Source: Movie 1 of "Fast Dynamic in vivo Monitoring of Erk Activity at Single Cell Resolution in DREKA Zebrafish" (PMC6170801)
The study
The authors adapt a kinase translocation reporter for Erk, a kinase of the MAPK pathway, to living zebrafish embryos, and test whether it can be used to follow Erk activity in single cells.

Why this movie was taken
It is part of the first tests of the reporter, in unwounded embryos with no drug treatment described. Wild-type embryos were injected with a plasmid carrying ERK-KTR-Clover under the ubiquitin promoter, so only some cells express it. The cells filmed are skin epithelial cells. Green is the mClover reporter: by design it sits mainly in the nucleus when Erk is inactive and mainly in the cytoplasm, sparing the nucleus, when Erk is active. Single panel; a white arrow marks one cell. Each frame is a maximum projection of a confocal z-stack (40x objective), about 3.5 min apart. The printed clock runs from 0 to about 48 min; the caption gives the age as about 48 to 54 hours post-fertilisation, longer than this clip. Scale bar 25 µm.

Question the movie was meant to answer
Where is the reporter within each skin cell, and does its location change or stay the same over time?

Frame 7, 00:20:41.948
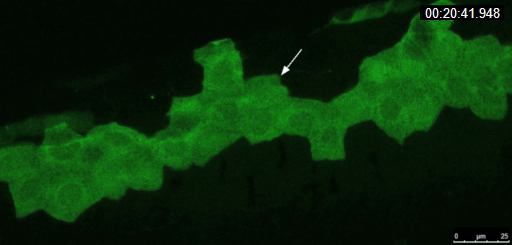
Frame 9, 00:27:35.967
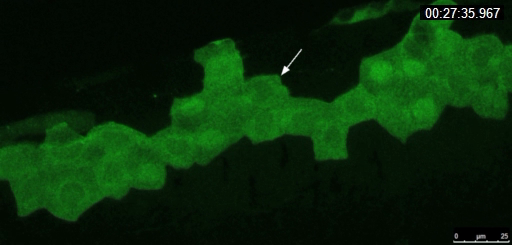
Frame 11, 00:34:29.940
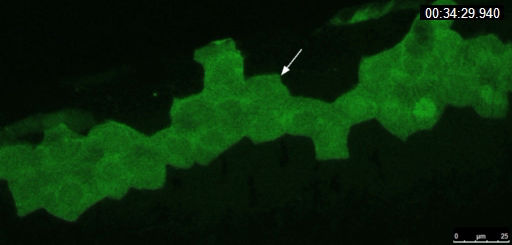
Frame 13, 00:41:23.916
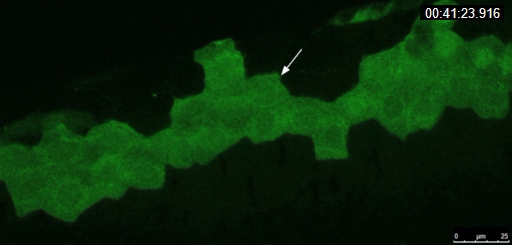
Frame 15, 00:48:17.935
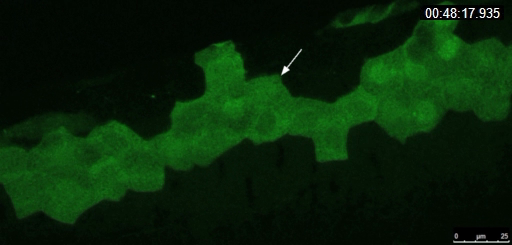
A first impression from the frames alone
The same three cells fill twice, about 20 min apart. The pair and the lower cell have bright nuclei around frames 8-11, lose them by frames 11-12, and all three are bright again at frame 15. The pair stays nearly in step both times, while the lower cell lags in the first episode and joins them in the second. Recurrence in the same trio suggests a shared local input or coupling, perhaps on a negative-feedback timescale. Two episodes cannot show a rhythm, and a shared change of depth could contribute to the pair's synchrony.

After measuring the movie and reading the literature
Neighbouring fish skin cells repeatedly pulse Erk
In one unwounded zebrafish embryo, three nearby skin cells slowly gathered an Erk reporter in their nuclei, expelled it within about 3.5 minutes and began gathering it again, while 9 of 18 other measured cells also showed such sudden losses at their own times.

What could not be tested comes first. The clip lasts 48 min, is projected, and has no nuclear or membrane marker and no perturbation, so a rhythm, cell coupling and a feedback mechanism are all untested.

The reporter leaves the nucleus when Erk is active and collects there when it is inactive. The first reader saw a pair (A, B) and a lower cell (C) fill, empty and fill again. The pixels confirm it in 3 of 3 cells. Nucleus-to-ring ratios rise from 0.80-0.86 to 1.42, 1.35 and 1.45, drop to about 0.9, and reach 1.26, 1.21 and 1.22 in the last frame. The pair empties together; C follows one frame later. In the first filling the three cross 1.1 across 2.8 frames, in the second across 0.5. Nuclei brighten while the ring dims, and the change survives bleach correction, so depth and bleaching are poor explanations.

The '20 min' is a lower limit, because the second filling has not peaked. The trio is also not unusual. Twelve of 21 cells show a one-frame fall above 0.25, and E, I and X (3 of 21) fall twice, 17-21 min apart. Randomly shifted traces give an equally correlated neighbouring trio in 15-33% of trials, and C-D-F scores higher.

Is there local coordination? The evidence is mixed. Cells within about 30 um empty 1.1 frames apart on average, distant cells 3.9 (12 cells, P=0.0002). Whole traces agree (P=0.0005 raw, 0.019 detrended). But the correlation effect disappears when the trio is left out (P=0.11 raw, 0.53 detrended) and weakens at wider distances. I therefore claim clustered timing in this clone, not coupling.

The shape is informative: 13 abrupt falls above 0.25 against no such rises, though at looser cuts it is 17 against 8. Through the reporter design this suggests fast activation and slow decline; slow reporter return may contribute. The paper's wounded cells activate in 2-4 min. Late MEK-inhibited skin shows no such fall. In Video 2 one of two cells falls quickly but refills over more than an hour, so the timing does not repeat there.

The source paper reports that skin cells change within minutes and shows this movie; none of Figures 1-3 or S1-S4 plots an untreated skin trace. Spontaneous ERK bursts that spread between neighbours are known in mouse epidermis (PMC4337632), and pulses in cultured keratinocytes. What is left is their timing and shape in embryonic zebrafish skin, from one embryo. Hours of unprojected stacks with a nuclear marker, with and without EGF-receptor inhibition, would decide.

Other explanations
1. Independent pulses that happen to line up in this trio: not excluded (11-33% under shift nulls; no correlation effect without the trio). About 35%. Against it: fall times cluster in space (P=0.0002), though this set includes the trio.
2. Shared outside input (ligand source, tissue stretch, unlabelled neighbours) instead of cell-to-cell relay: not separable.
3. Depth or focus change: about 5%. Nucleus and ring move oppositely, F does not follow, H empties while the trio fills, falls are staggered. For it: a small tissue shift at frame 15 (left region about 2 px), but the second filling starts by f13-f14. Projected frames cannot exclude it fully.
4. Bleaching, display, repeated frames: about 1%. Bleaching is smooth; frame differences 3.3-5.3, no duplicates.
5. A and B share a cytoplasm or are recent sisters: about 10%; no membrane or lineage marker.
6. Reporter kinetics shape the sawtooth: likely in part; slow KTR dephosphorylation and Cdk1 sensitivity are reported (PMC7615346). Cdk1 as the cause is unlikely, since none of the trio is seen to divide, but untested.

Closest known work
Nearest: PMC4337632 (passages opened): unwounded mouse epidermis, radial cell-to-cell ERK bursts, about 1.5 um/min, radius about 48 um, single-cell duration 47 +/- 15 min. Same: spontaneous, locally coordinated epidermal ERK. Differs: mouse, occasional bursts, FRET.
PMC7395546 (passages opened): ERK pulses in cultured human keratinocytes, a class above 1.5 pulses/h; DUSP6 reduces pulses. Differs: culture.
PMC6387119 (review, opened): MCF10A bursts of 20-30 min; NRK-52E spontaneous firing passed to neighbours by ADAM-shed EGF ligands. Differs: cell lines.
PMC7615346 (opened): zebrafish Erk-KTR, mitosis-driven oscillation in the blastula, Cdk1 and dephosphorylation caveats; it cites this paper for skin only about mitosis.
PMC9167624 (Drosophila) and PMC6337290 (zebrafish ERK FRET, no hit for skin, pulses or oscillation) opened.
Left as new: only the timing and waveform in unwounded embryonic zebrafish skin.

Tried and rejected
Depth/focus: disfavoured by opposite nuclear and ring changes and non-following neighbours. Bleaching: divided out, pulses remain. Splices or repeats: none. First automated detector missed visible falls (positive control failed), so its zeros were discarded; the rewritten one recovers the visible falls, with a threshold-dependent asymmetry. Trio-specific coupling: not significant against circular shifts. Local correlation without the trio: not significant at 65 px. Phase-correlation drift is unreliable in the right region (fixed overlays, frame edge), so ROIs were placed by hand. Pre-inhibition part of Video_8 is already drug-exposed and does not test spontaneous pulsing. An earlier count of mine, '13 of 21 cells', was wrong: it is 13 falls in 12 cells.

